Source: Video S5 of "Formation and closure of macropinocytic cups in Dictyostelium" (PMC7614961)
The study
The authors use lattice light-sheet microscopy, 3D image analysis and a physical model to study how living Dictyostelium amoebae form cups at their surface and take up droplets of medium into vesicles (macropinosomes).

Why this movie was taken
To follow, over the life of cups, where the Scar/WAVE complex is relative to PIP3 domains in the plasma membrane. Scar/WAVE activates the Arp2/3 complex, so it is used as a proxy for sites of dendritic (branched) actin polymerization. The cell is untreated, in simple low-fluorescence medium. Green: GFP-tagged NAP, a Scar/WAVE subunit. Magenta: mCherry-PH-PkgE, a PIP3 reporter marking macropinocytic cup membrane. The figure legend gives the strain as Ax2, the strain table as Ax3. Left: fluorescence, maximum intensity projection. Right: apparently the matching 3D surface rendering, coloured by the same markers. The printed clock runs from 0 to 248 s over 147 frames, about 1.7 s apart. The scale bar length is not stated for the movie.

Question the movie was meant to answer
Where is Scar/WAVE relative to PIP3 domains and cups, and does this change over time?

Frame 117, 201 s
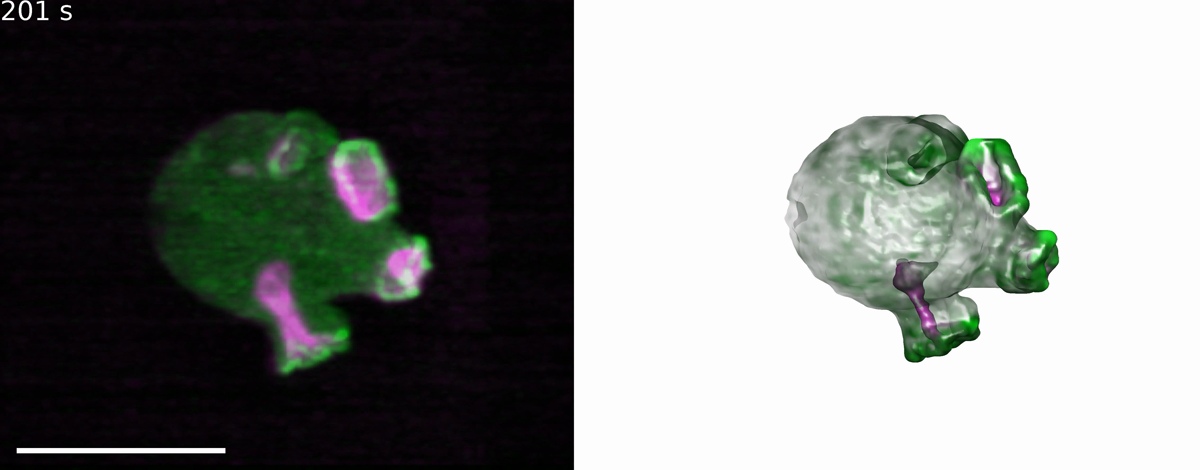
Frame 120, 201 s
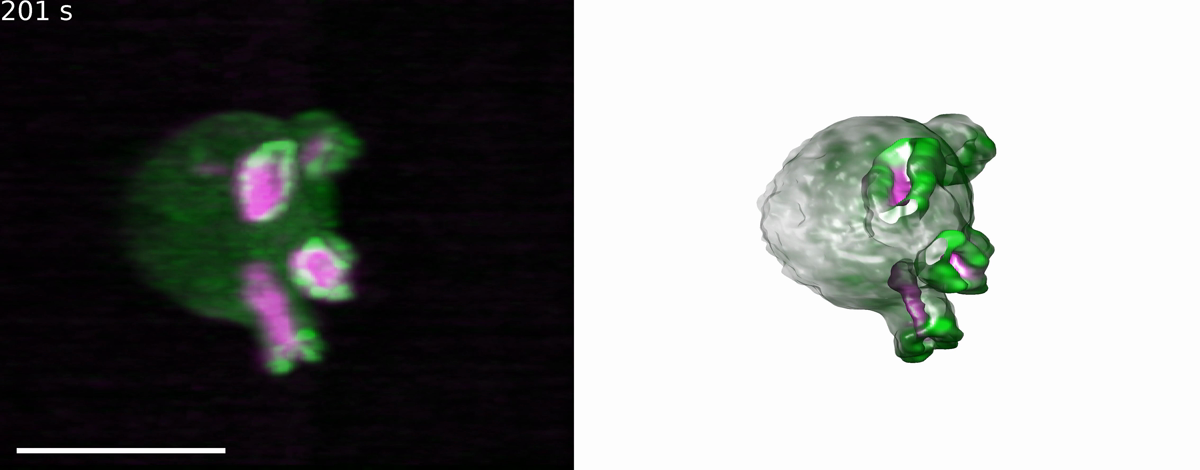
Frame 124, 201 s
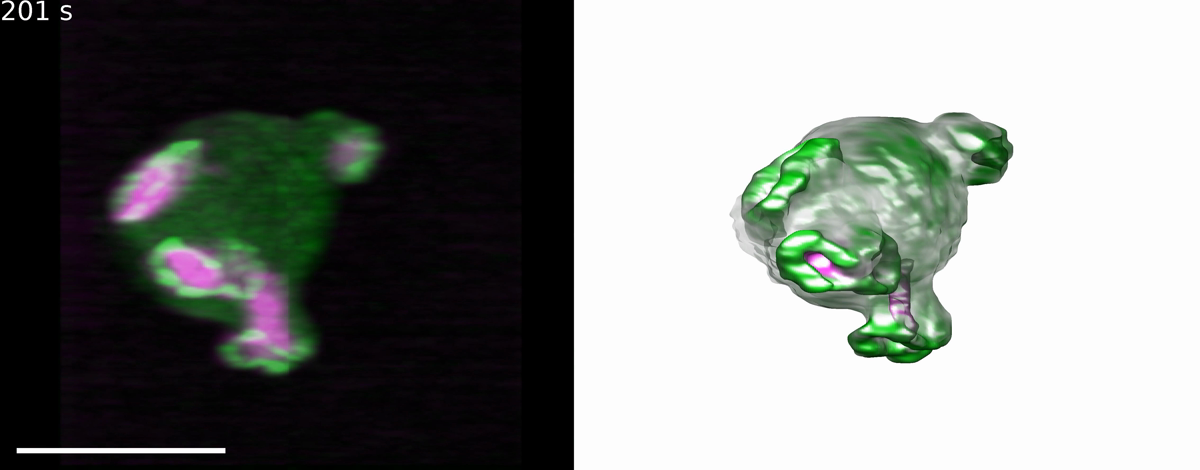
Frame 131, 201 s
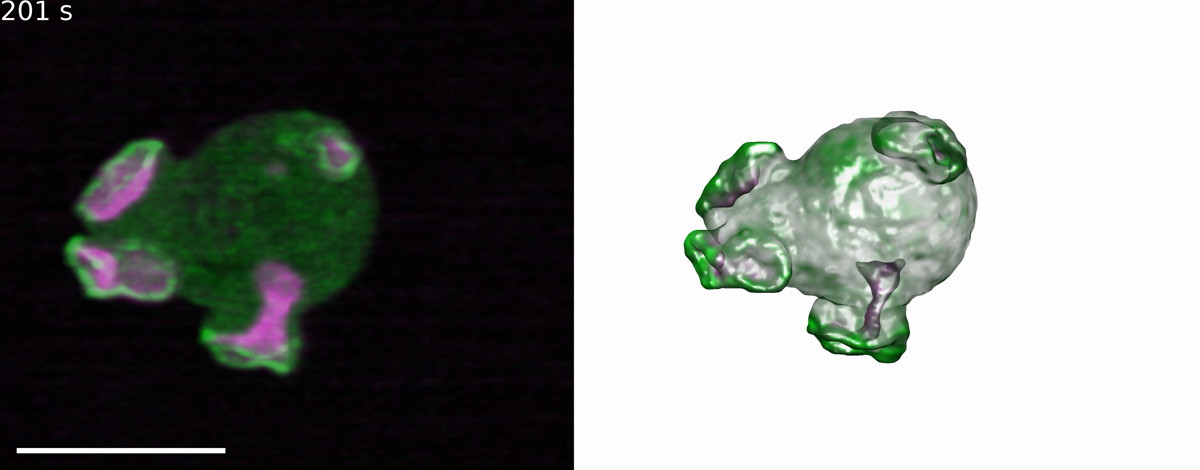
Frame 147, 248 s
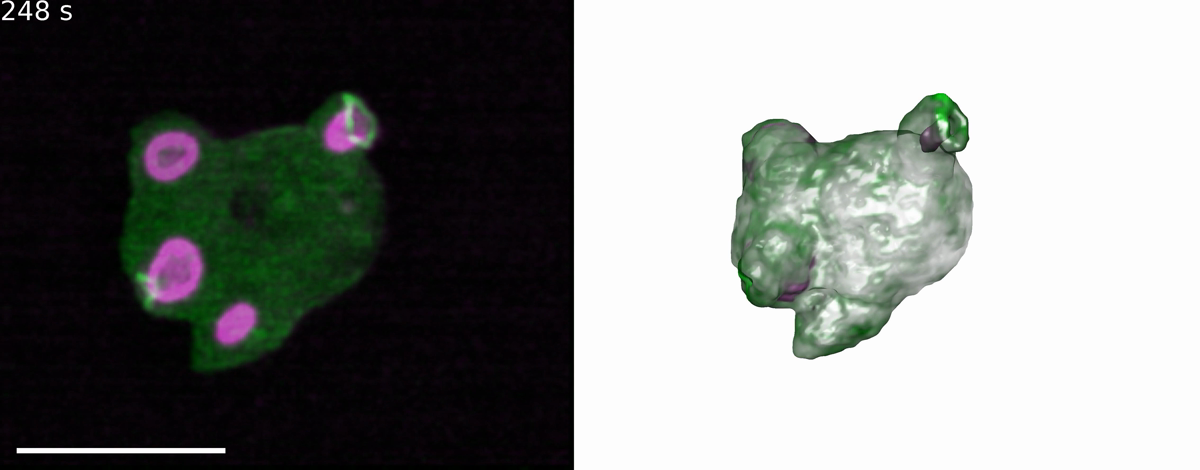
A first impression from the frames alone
The lip left behind acts as a ready-made seed for a second cup. Seen: after the base separates, the residual PIP3 strip keeps its NAP border and spreads into a new bowl by 218 s. Its mouth narrows by about 238-241 s, and it is a NAP-free PIP3 oval at 248 s. It never passes visibly through a PIP3-free stage. Inference: the cell can skip initiation and reuse a PIP3 and Scar/WAVE template, taking about 40 s from one probable macropinosome to the next. This could raise uptake per initiated domain.

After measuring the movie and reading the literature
One feeding cup makes two vesicles in turn
After an amoeba's drinking cup pinches off a vesicle from its base, the open mouth stays on the surface, widens and seals into a second vesicle about 37 seconds later; the authors already describe this, using this same cup.

Dictyostelium drinks by forming cups around patches of PIP3 membrane bordered by Scar/WAVE. The first reader noticed that after one cup in Video S5 lost its base, the lip left behind became a second vesicle, and suggested that the lip is a ready-made seed that could raise uptake.

The uptake idea cannot be tested here: there is no fluid dye and no unselected count of vesicles per patch. The event itself is real. Pocket and mouth are one PIP3 object in frames 132-134 and two in frames 135-136 at all six thresholds. The pocket fades. The remnant never loses PIP3: its projected area rises from 2219 to 3969 px in frames 135-139, then falls to about 1600 px as it rounds up. NAP stays at its rim, is a focus at frame 146, and is gone at frame 147. The interval is about 37 s. The bowl is already open when the pocket leaves, so this is one cup closing twice, not a second cup grown from a strip.

Of the cups I could follow from a base release to the next closure, 3 of 3 reused the remaining patch: this one, one shown in Videos S2 and S3, and one in the DdB strain in Video S4, about 17 s apart. All are examples the authors chose. In the DdB cup the remnant was dim before it brightened. The S7 clip ends too soon, and S6 was not scored.

Time saving is not general. Here the second interval is shorter than the 84-87 s before the first release, but in the S2/S3 cup the intervals are about 57-60, 22-25 and 75 s, so the last is longer than the first. The paper also describes a mutant whose many small base closures come from inefficient patches.

The paper already reports the event: PIP3 left after basal closure can yield further macropinosomes, usually ending with a lip closure. Figure 3D is this very cup, with closures at 87 and 124 s, and Figure 1C shows another. A 2024 review says of this cup that the remaining PIP3 and Scar/WAVE quickly form another vesicle. A 2021 simulation had already produced closure at the waist, renewed expansion and a second closure.

Seen: persistence of the patch and two closures. Untested: sealing, mechanism, and any gain in uptake. I score it as real, correctly recognised in outline, and already in the source paper.

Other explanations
1. The later bowl is a separate new PIP3 patch: about 2%. For: projection could hide a neighbour. Against: no PIP3-free frame, a continuous NAP-bordered mouth before and after separation, and the single tube in the 3D rendering of Fig 3F.
2. The first oval is still on a thin tether at frame 135: about 10%. For: tethers are reported and no dye was used. Against: two components at all six thresholds in frames 135-136, and the pocket fades while the remnant does not.
3. Two lobes of a complex cup closing separately: about 5%. For: such cups exist (Fig S1A-B) and a small side lobe shows in frames 135-137. Against: one stem into one mouth, and closures 37 s apart.
4. Splice, rotation or bleaching artefact: about 1%. The rotation ends before frame 134, the clock advances normally, and cell-body green is steady at 58-62 in frames 132-147.

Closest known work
Nearest: PMC7614961 (source, opened), same cup, same reading.
PMC7616836 (2024 review, opened in passages): same cup; "The PIP3 and Scar/WAVE remaining at the plasma membrane then quickly form another microsome (124 sec) whose closure extinguishes the PIP3 domain"; remaining PIP3 "can spawn further macropinosomes".
PMC8560551 (2021 simulations, opened in passages): predicted it; the cup "closed at its waist" while "the remaining open half continued to expand at the edge", followed by a second closure. Differs: simulation, no Scar/WAVE data.
PMC5154761 (eLife 2016, opened in passages): 62% of cups (n = 152) start by splitting of existing ones, and SCAR rings PIP3 patches throughout. Differs: splitting, not base-closure residue.
Left as new: nothing observed; only the unmeasured idea of uptake per initiated domain.

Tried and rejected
Tested for a PIP3-free gap, a new patch, and a splice or rotation artefact: none found. Rejected peak PIP3 intensity as a measure of persistence (display-limited). Rejected the left-hand cup of the main movie, frames 78-93, as a counted case: it releases several vesicles while PIP3 persists, but lobes overlap and the lineage cannot be followed safely in projection. The first row of a check measured a title card and was ignored. S6 and S7 gave no countable second closure. A general shortening of the interval was tried and not supported.

